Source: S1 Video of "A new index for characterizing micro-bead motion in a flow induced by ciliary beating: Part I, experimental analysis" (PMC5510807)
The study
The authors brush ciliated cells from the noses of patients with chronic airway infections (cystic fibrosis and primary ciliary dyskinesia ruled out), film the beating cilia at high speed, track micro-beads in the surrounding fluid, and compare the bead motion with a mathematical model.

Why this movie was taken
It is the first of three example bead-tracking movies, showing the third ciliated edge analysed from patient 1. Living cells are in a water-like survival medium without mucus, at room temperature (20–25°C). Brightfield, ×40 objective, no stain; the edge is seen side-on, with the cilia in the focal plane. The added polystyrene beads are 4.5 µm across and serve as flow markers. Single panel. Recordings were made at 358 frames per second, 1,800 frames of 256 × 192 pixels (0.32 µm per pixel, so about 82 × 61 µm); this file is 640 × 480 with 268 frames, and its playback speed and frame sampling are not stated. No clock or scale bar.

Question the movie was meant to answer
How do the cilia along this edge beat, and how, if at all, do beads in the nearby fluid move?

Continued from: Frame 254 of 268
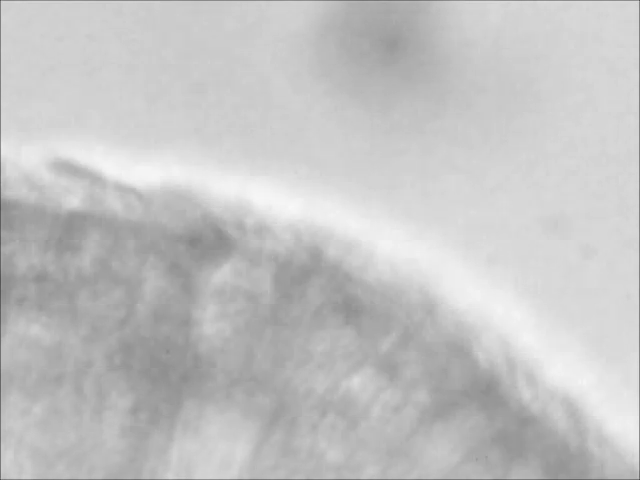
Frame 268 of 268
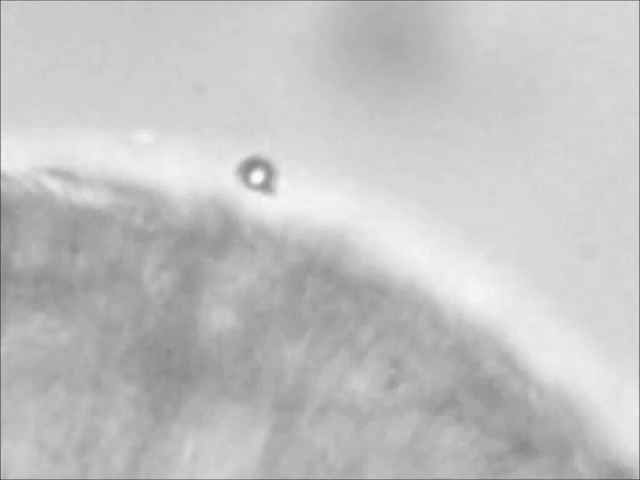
The carpet is carrying what is probably the movie's first clearly identifiable 4.5 µm bead, a sharp ring with a small attached fragment. The bead enters beyond the steep side, follows the bend toward the flatter side at 4–5 µm per movie frame, and closes from roughly 15 to 5 µm off the carpet. Its slight quickening fits ciliary pumping that is strongest near the tips, though a background current is not excluded. A speck ahead, probably debris, takes a similar converging path at about 4 µm per frame.

The fragment stays on the bead's trailing side, so the bead mainly translates without obvious spinning. This suggests little shear across it, although undersampling could hide rotation.

Ciliary streaks on the flatter stretch keep changing until the end. The steep carpet's late smoothness, with simultaneous changes in cell texture and bead contrast, is probably a focus shift rather than stopped beating. Transport is thus one-way throughout; wave direction and beat frequency remain unresolved.

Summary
Human nasal epithelial cells keep their place while their motile cilia bend continuously and fluid moves past in one direction. In such cilia, dynein-driven microtubule sliding powers asymmetric strokes that pump fluid; the movie shows the bending and the transport, not the motors. From the first frames the carpet is beating and suspended objects travel from the steep side toward the flatter side. This direction holds in every tracked passage. Small particles and bodies within about 3–4 µm of the tips move about 4.5–6 µm per movie frame, those about 10–14 µm out about 3.6–4.6, and those beyond 20 µm about 2–2.7. Some strongly defocused objects lag at a given height, probably because they lie outside the focal plane. Groups of cilia alternate between raised and flattened postures, returning about every second movie frame throughout, with neighbours out of phase. The cell bodies are not rigid: they rock sideways by up to about 1 µm, mostly reversing each frame. Long rows of alike cilia recur at frames 218–228, and similar arches at 78–88, 185 and 254. At the end, a sharp bead is carried around the bend to about 5 µm from the carpet. Real times are unknown.

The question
The movie answers it partly. The cilia beat in locally coordinated groups with a dominant period slightly over two movie frames. On the flatter stretch the phase shifts steadily, by about 45° every 4 µm, which fits a metachronal wave with an apparent repeat near 30 µm; near the bend neighbours are almost in phase, and on the steep side the pattern is weaker. Particles move one way, toward the flatter side, at roughly 2–6 µm per movie frame, faster closer to the tips. The clearest bead, at frames 256–268, follows the bend at about 4–5 µm per frame. The same group has reported that the fastest beads are those closest to beating edges (PMC4518617). This gradient makes ciliary pumping the likeliest cause, but no cilia-free control excludes a contribution from background current. True beat frequency, individual strokes, wave direction and speed per second remain unresolved, because the two-frame rhythm could be undersampling. Late smoothness of the steep carpet is probably a focus change.

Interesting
First, the whole tissue rocks in nearly the same rhythm as its carpet, while the fixed shadow does not follow. It may recoil as many cilia push together. Vibration of the preparation is possible, but the final bead does not move with the tissue. In the companion movie of patient 10, tissue and carpet share a different rhythm, close to three frames. Confidence is high for the rocking, moderate for recoil. Filming tissue and a bead fixed to the coverslip at full rate, before and after stopping the cilia, would test it.

Second, coordination is patchy: phase is graded on the flatter stretch, nearly uniform at the bend and less consistent on the steep side. Coupling may be loose, or cell polarity may vary. Confidence is moderate for the pattern, low for its cause. Phase maps from the full-rate recording, with basal-foot staining for polarity, would test this.

Third, several particles close on the carpet as they travel, including the final bead, from about 15 to 5 µm. Cilia may draw fluid inward, exposing them to more particles, but a straight current meeting rising tissue or settling could contribute. Confidence is low to moderate. Three-dimensional tracking before and after reversibly stopping the cilia would separate these.

